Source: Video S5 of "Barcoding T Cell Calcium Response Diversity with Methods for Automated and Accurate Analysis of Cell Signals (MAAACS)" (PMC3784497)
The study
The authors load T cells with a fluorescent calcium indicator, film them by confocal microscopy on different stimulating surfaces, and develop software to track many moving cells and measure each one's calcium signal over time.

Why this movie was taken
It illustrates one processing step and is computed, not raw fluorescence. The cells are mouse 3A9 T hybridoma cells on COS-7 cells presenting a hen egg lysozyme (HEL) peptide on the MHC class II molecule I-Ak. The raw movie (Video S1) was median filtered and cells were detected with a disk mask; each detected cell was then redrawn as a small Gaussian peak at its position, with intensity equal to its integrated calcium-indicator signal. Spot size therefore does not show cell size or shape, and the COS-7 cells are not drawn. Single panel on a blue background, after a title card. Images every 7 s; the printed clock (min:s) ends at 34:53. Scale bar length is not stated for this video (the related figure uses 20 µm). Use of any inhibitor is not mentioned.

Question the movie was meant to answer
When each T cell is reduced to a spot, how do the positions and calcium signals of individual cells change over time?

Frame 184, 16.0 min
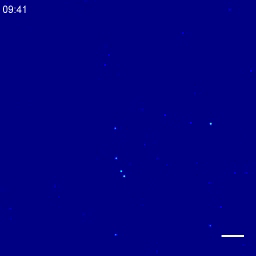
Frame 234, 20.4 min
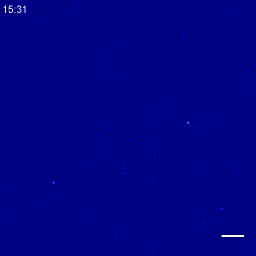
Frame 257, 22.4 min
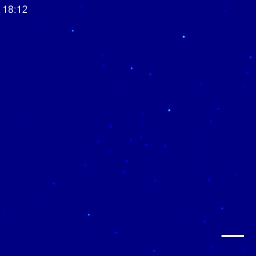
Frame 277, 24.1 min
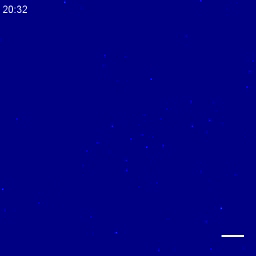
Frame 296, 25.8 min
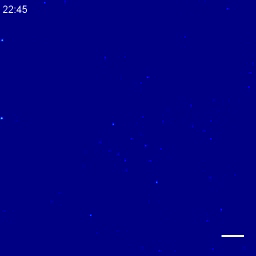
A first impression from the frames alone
Some touching T cells flare within one or a few frames of each other. Seen: these pairs brighten nearly together although most cells are unsynchronised, and their decays often differ. The earlier shuffling test found five near-simultaneous starts at touching distance against about 1.6 expected. Inference: a shared peptide-bearing COS-7 cell, a local released signal, mechanical coupling or direct contact signalling could start both cells, which then clear calcium independently. Some pairs may still be one body detected twice, especially the joined 06:46 pair.

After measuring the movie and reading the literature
Some paired calcium flares are one cell
In one recording, four pairs of neighbouring dots lit up within the same 7-second frame, more often than chance, but in the raw images one pair is almost certainly, and a second is probably, a single stretched T cell drawn as two dots, while the other two pairs cannot be settled.

What cannot be tested comes first: there is no membrane or nuclear label, no blocker, no unstimulated control and no second recording. Whether two lobes are one cell is judged from shape, and any mechanism is untested.

The observation holds for 4 of 4 named pairs. Two spots 8-9 µm apart start in the same 7 s frame at 159, 297, 303 and 395. Among 90 flares, 4 such pairs occur where 0.17 are expected by shuffling and 0.16-0.38 when each time is only jittered locally. The excess does not reach 13-25 px, one or two cell diameters away (0 against 0.48).

The raw recording changes the reading of some of them. Pair A is a single rod whose area stays at 131-137 µm² while the software's count on it goes from one spot to two at frame 145, and back to one at 174. Its lower end becomes a tapering tail. This is one body detected twice, as the paper says happens with peanut shapes. Pair C begins as one body, grows a knob, flares with two lobes and ends as one body; that is probably one cell, but its visible area triples, so a second cell coming into focus is possible.

Pairs D and B stay open. D is two lobes joined for over four minutes, moving and fluctuating together, yet it entered as two discs and its flaring area, 159 µm², is above every single flare (maximum 144). B is two bodies with a dip between them; both rise slightly one frame before saturating.

The statistics do not decide the matter. With A and C merged, two pairs remain, still above chance (p 0.005-0.013); only if D is also one cell does the excess fade (p 0.07-0.13). Against general contact signalling, 35 of 41 flares with a body in contact had no partner, and with a stricter count 1 of 25 clear contacts did.

So the first reader's caution about double detection was right for A and probably for C, and its signalling ideas remain untested for D and B. No paper found reports paired flares in touching T cells, though Jurkat cells can pass dye. The practical point is modest: check synchronous neighbouring tracks against raw shape before reading them as communication.

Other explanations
1. Conjoined doublet (sisters with a bridge, or a stable aggregate). For: D's two discs, steady spacing, shared baseline changes, large area. Against: no division seen. About 45% for D, 20% for B.
2. Shared peptide-bearing COS-7 cell. For: possible for B and D. Against: no excess at 13-25 px (0 vs 0.48), a weak test with so few events; COS-7 cells are not visible. About 10-15% for B or D.
3. Gap junction or direct contact signal. For: B's lobes both rise slightly at 296 (80 to 116, 128 to 169) before saturating together; Jurkat cells pass dye (PMC4741621). Against: 35 of 41 flares with a body in contact had no partner; stricter 1 of 25 clear contacts did. Contact was judged from fluorescence only. About 15% for B or D.
4. Released signal such as ATP. No excess beyond contact. Under 5%.
5. Chance. Rejected for all four (p 0.0006 or less) and for two remaining pairs (p 0.005-0.013); not rejected for one (p 0.07-0.13).
6. Landing or focus change. Against: all were visible before flaring; possible for C's knob.

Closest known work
Nearest: PMC3784497 (source, opened, read in part): same recording, states that one peanut shape gives two targets. Left as new: only the worked example that this can create a false synchronous pair.
PMC4741621 (opened, passages): gap-junction-dependent dye transfer among leukaemia cells including Jurkat. Same: T-line cells can couple on contact. Differs: flow cytometry over hours, no calcium timing.
PMC7279457 (opened, one passage): connexins at immune synapses; nothing seen on paired T cell flares.
PMC5747518 (opened, passages): calcium rises go with pauses and cites rounding on antigen contact; bears on lobe retraction only.
PMC7723299 (opening of abstract only): segmentation of touching cells.
Searches found no report of paired flares in touching T cells; they cover titles and abstracts only.

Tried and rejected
No frozen frames after the title card in S1, S3 and S7. A stricter raw-movie onset rule found only pair D of the four, plus close pairs at 134, 177, 205 and 260 that include cells newly in view; so the raw detector does not confirm A, B and C on its own, and the statistics rest on the spot movie. Spot pairs 307 (5.1 px) and 315/316 (same spot) were removed. Collapsed lobe traces and thresholded areas that include neighbours (A 154-166, D 396-398) were discarded. A first spot count around A included a neighbour and was replaced by one inside the body outline. Withdrawn from the first version: that most of the four pairs are one cell.

